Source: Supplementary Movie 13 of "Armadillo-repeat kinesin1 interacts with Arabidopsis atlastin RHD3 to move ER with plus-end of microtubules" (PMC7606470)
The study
The authors work on Arabidopsis root hairs, single cells that elongate at their tip. They ask whether and how RHD3, an atlastin-type GTPase that fuses tubules of the endoplasmic reticulum (ER), and ARK1, an armadillo-repeat kinesin already known to localise to the growing (plus) ends of microtubules, work together.

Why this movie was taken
It is one of a pair testing whether ARK1 depends on RHD3. This one shows a growing root hair of the rhd3-1 mutant, which makes short, wavy root hairs; the companion, Movie 12, shows the same marker in ren9-1 (an ark1 mutant) rescued by it, with RHD3 present. The only marker is gARK1-GFP (ARK1 from its own promoter, tagged with GFP), shown in greyscale: bright spots are ARK1-GFP punctae or comets. Single panel, cell cortex, spinning disc confocal, probably 100x oil objective. 21 frames, 2 s apart, about 40 s in all. No clock or scale bar is printed.

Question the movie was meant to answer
How are ARK1-GFP spots distributed, and how do they move, in a growing root hair lacking functional RHD3?

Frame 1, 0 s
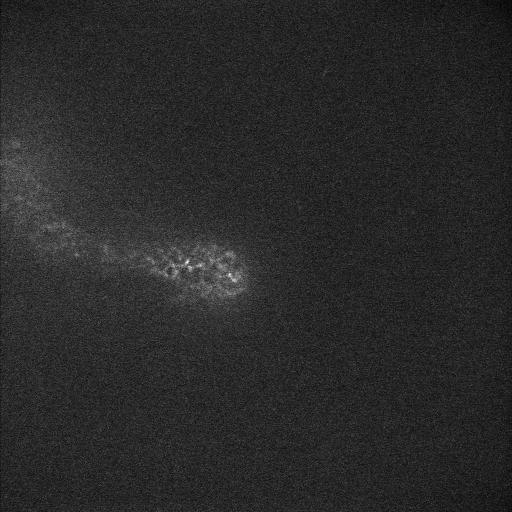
A root hair is one epidermal cell that grows only at its dome, where secretory vesicles deliver new membrane and wall. Microtubules help keep that growth on course, and ARK1, a kinesin, is known from earlier work to ride their growing plus ends, where it appears as comets. ER tubules branch through the same cytoplasm, and RHD3 normally fuses them into a continuous network. This hair lacks functional RHD3, so the movie asks whether ARK1 still forms spots and still travels as it should when that fusion machinery is missing.

At the start, ARK1-GFP is concentrated in the apical cytoplasm: a few bright punctae, some near the dome and others further back, sit in a mottled, dimmer signal that probably includes unbound cytosolic protein. Small dark gaps in this signal are perhaps organelles or vacuoles that exclude it. The shank bends away behind the tip, as expected of a wavy mutant hair, and its signal is weaker and blurred, partly because it leaves the focal plane, so the tip enrichment may be overstated. ARK1 can therefore still gather into spots without RHD3. Whether these are moving plus-end comets or stationary clusters cannot be told from one frame.

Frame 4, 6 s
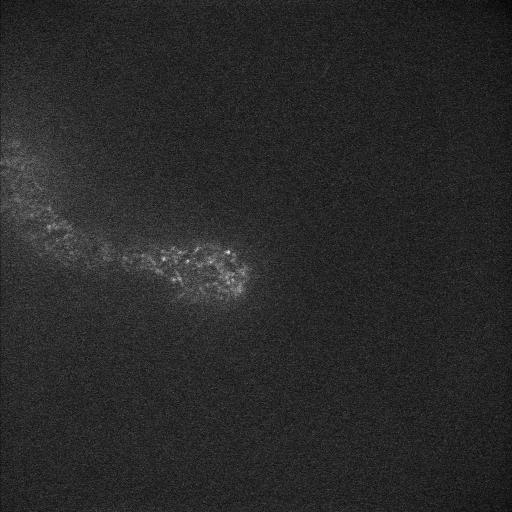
ARK1-GFP is being rearranged within seconds through the apical cytoplasm, but at least one punctum stays put. That spot, behind the dome in the middle of the apical region, keeps its place from 0 to 6 s while its brightness rises and falls. A growing plus end would probably have carried a comet a few tenths of a micrometre in that time, so this looks more like ARK1 held on a stalled microtubule end or in a cluster, perhaps tied to ER.

The other spots are short-lived. The bright group near the dome breaks into a diffuse patch, and by 6 s a new bright punctum sits at one flank of the apex. With 2 s sampling I cannot link these into tracks, so ARK1 binding and release, cytoplasmic streaming, or spots crossing the focal plane could each explain the turnover. The dark gaps also shift, showing the cytoplasm itself is moving. The dome does not measurably advance, as expected over 6 s.

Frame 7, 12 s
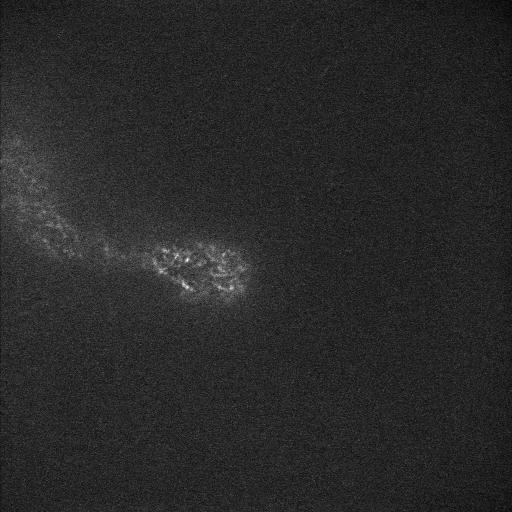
ARK1-GFP is now gathering into short strings and curved rows around darker cytoplasm, so it looks less like scattered dots than it did at 6 s. It could be decorating microtubules, or lining ER strands or the edges of organelles that exclude it. Without a second marker these cannot be separated.

The spots behave in two ways. The punctum in the middle of the apical region has still not moved after 12 s and is bright again, which strengthens the case for a held cluster or a stalled plus end. Along one flank behind the dome, by contrast, a spot appears progressively nearer the tip and by 12 s is a streak lying along the cell edge. This is the best candidate yet for a comet on a microtubule growing tipward, although successive spots lighting up along one strand would look the same. If it is a comet, ARK1 can still travel without functional RHD3. The dome shows no clear advance.

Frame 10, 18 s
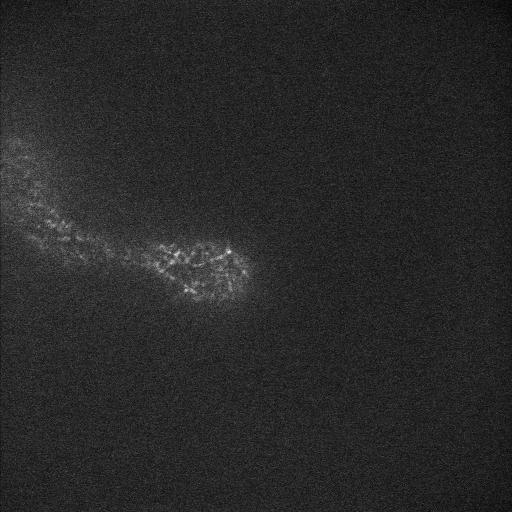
ARK1-GFP is now lying along lines as well as in spots. Between 14 and 16 s several short streaks appear in the apical region, and by 18 s a thin, nearly straight line runs obliquely toward the flank just behind the dome, ending in a bright punctum. This looks like ARK1 at a microtubule end with weaker binding along its length, but an ER strand could look similar. That punctum sits where a spot flared at 6 s and brightens in place from 16 to 18 s, so ARK1 is accumulating there again or coming into focus rather than visibly travelling.

The flank streak behaves more like a comet. Its tipward end keeps advancing until 16 s, having covered roughly a quarter of the hair's width since 4 s, and is level at 18 s, so it has slowed or paused. It moves along a fixed line while the in-focus outline barely changes width, which fits ARK1 on a microtubule growing tipward better than a focus shift; ARK1 filling an existing strand remains possible. The central punctum holds through 14 s, forms one end of a streak at 16 s, and dims to about half by 18 s without leaving its site. Without RHD3, ARK1 still binds linear structures, and at least one of its fronts travels.

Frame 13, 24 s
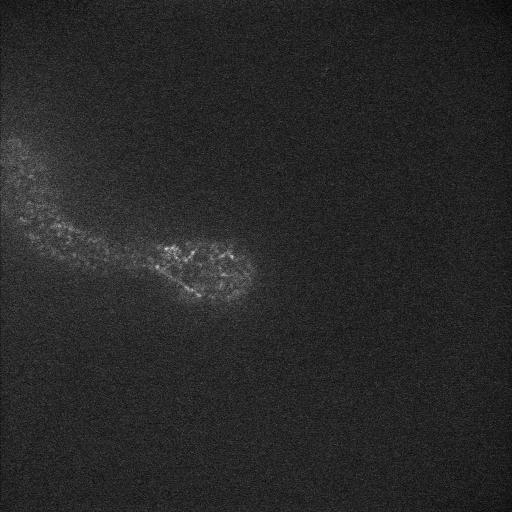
ARK1-GFP now marks one long, persistent track whose tipward end is advancing again. Behind the dome, the separate spots seen along one flank at 18 s join by 20 to 24 s into a nearly straight line running from the neck of the apical region toward the tip. Its rear stays near the neck and the line does not shift sideways, while its tipward end gains about a tenth of the hair's width in 6 s, bringing its travel since 4 s to about a third of that width. A straight track lasting this long is probably a cortical microtubule or bundle bearing ARK1 along its length as well as at its end, and the steady advance suggests a growing plus end. A stretched ER strand, or ARK1 spreading along an existing track, remains possible.

The oblique line near the dome behaves differently: it has largely gone by 20 s, and its bright punctum dims in place. Such an abrupt loss suggests ARK1 release or a strand leaving focus more than gradual shrinkage from one end. On the opposite flank clusters keep rearranging, but the central punctum is bright again at 22 s and by 24 s anchors a short streak like the one at 16 s, so its site was held while ARK1 came and went. Without RHD3, ARK1 thus shows an advancing front beside fixed sites that flicker.

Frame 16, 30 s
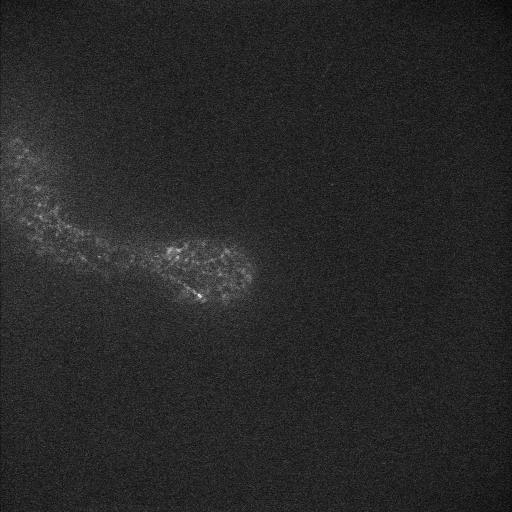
ARK1-GFP is now concentrating at one end of the long flank track while thinning along the rest. The line still reaches the neck at 24 to 26 s, breaks into beads at 28 s, and by 30 s its rear half is faint while its tipward end carries the brightest punctum in the hair. That end, which had been advancing, gains almost no ground over these 6 s. A plus end that has paused and keeps binding ARK1 would fit, with ARK1 either released from the rest of the microtubule or moving along it. Loss of the rear polymer, or that part leaving focus, would look similar.

On the opposite flank, the angled streak is gone by 26 s, leaving the fixed central punctum, which is faint by 30 s. The cluster near the neck persists and changes shape, ending as a small curved patch, perhaps ARK1 around an organelle or on tangled ER. Short streaks also come and go in the shank, so ARK1 binding is not confined to the apex. Without RHD3, ARK1 enriches at a track's end while the front that carried it tipward stalls.

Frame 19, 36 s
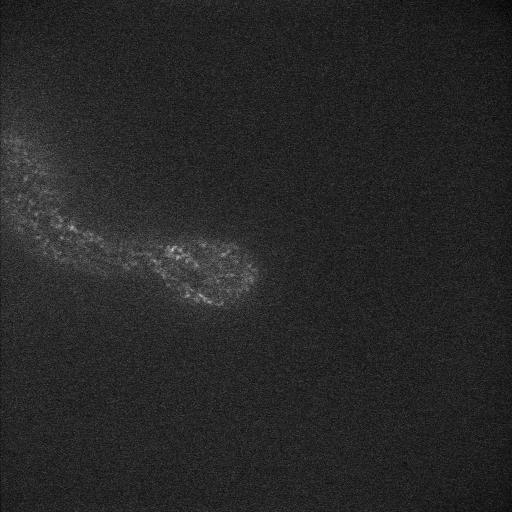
ARK1-GFP at the flank front is moving tipward again. The bright end punctum dims by 32 s as signal spreads into a beaded streak that by 36 s bends along the cell edge toward the tip, and its leading end gains about a seventh of the hair's width in 6 s. The main track behind it stays in line, so a paused microtubule end that resumed growth would fit; ARK1 binding to a second, curved track could explain the bend. The apical interior darkens slightly, the rim becomes clearer and the in-focus outline has widened since about 20 s, so a changing focal plane may also have exposed more of this strand.

On the opposite flank, the curved patch resolves into bright punctae by 32 s, then into a row reaching the middle of the apical region. The punctae nearest the neck barely move, but the leading spot shifts tipward and inward from 32 to 36 s at a speed similar to the flank front. This may be a short comet run on a differently oriented microtubule, or successive binding along one strand; three frames cannot decide. ARK1 thus keeps exchanging and realigning without RHD3, and what moves does not follow one shared line.

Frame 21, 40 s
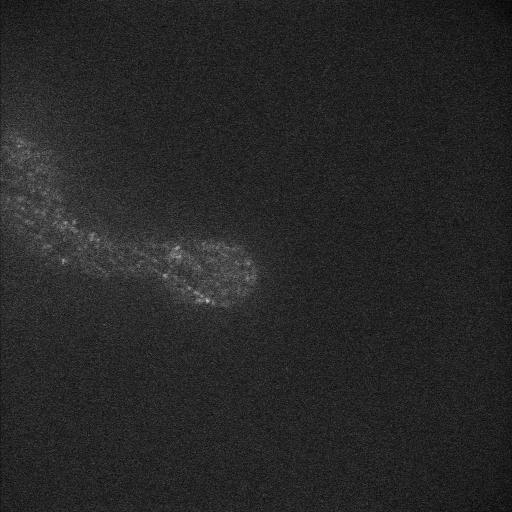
ARK1-GFP returns to the long flank track, which argues that the underlying strand lasted while its ARK1 coat came and went. By 38 s the line again reaches back toward the neck of the apical region, and at 40 s it is a straight row of beads with a punctum at its rear and the brightest one near the tipward end. The thin curved part seen at 36 s has faded, but the main front holds the ground it gained: since 4 s it has travelled about half the hair's width. If this hair is 8 to 10 µm wide (assumed), that is roughly 6 to 8 µm per minute, close to plus-end growth of about 7.4 µm per minute in Arabidopsis cotyledon cells [PMC5443160]. A microtubule growing intermittently, with ARK1 at its end and along its length, fits best, though an ER strand remains possible.

On the opposite flank, the cluster near the neck opens into a small ring at 38 s, then closes to a patch, as if ARK1 briefly outlined an organelle or an ER loop; the row ahead of it thins to a line and fades. A thin line toward the dome is clearest at 38 s.

Over 40 s without RHD3, ARK1 forms spots, rows and lines that exchange quickly. One front travels far with pauses, while most other spots flicker in place. Whether that mixture reflects loss of RHD3 needs comparison with hairs that have it, and a microtubule marker.

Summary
A root hair extends at its dome, where microtubules help steer growth. Earlier work places ARK1 on growing microtubule plus ends. In this rhd3-1 hair, ARK1-GFP still gathers into structures that rearrange within seconds. From 0 to 12 s it forms scattered punctae and short curved rows around darker cytoplasm. One central punctum keeps its site until about 28 s while its brightness rises and falls. Along one flank, a front of ARK1 moves tipward from about 4 s, and by 20 to 24 s spots behind it join into a long, straight track, probably a cortical microtubule or bundle. The front slows near 18 s, nearly stalls from 26 to 30 s, moves again by 36 s and then holds to 40 s. The main track keeps its sideways position, so its end advances rather than the whole strand shifting. After 16 s apical spots become fewer and fainter while shank spots become clearer, which may be focus as much as redistribution. The dome outline ends nearly a tenth of the hair's width further forward while the shank stays still, so drift is unlikely; growth and focus change cannot be separated.

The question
The movie answers this partly. Distribution is clear: without functional RHD3, ARK1 is not simply diffuse but forms punctae (0 s), curved rows (12 s) and lines (24 s), in the apex and, from about 18 s, more clearly in the shank. Movement is mixed. Most traceable spots flicker at fixed sites, but the flank front covers about half the hair's width between 4 and 40 s, with pauses, at a speed plausible for a growing plus end. A second spot moves tipward and inward only from 32 to 36 s, and streaks lie at several angles. ARK1 can therefore probably still follow a track without RHD3, but its behaviour lacks one shared direction. In Movie 12, with RHD3 present, the brightest ARK1 clusters sit at the fronts of several nearly parallel, tip-directed lines and move tipward with the dome. That contrast suggests RHD3 helps organise ARK1 movement rather than permit it, but one hair of each, viewed in different planes, cannot establish this; counts across hairs are needed.

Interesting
First, ARK1 appears along a track as well as at its advancing end (24, 30 and 40 s). It may bind the microtubule lattice, or several plus ends may sit along a bundle. I am moderately sure that the front advances, less of the track's identity. Image ARK1 with microtubule and ER markers, and depolymerise microtubules with oryzalin.

Second, ARK1 is brightest at the front when it stalls at 30 s, while the rear thins. It may walk to, or be retained at, a paused plus end. Confidence is low, since focus could change too. Faster kymographs, photobleaching and a motor-dead ARK1 would test this.

Third, ARK1 borders round dark areas at 0 and 12 s and forms a small ring on the opposite flank at 38 s, roughly an eighth of the hair's width across, now a patch at 40 s. It may line organelles or unfused ER, or cytosolic protein may simply be excluded. Confidence is low. Vacuole, plastid and ER markers, with free GFP as a control, would distinguish these.

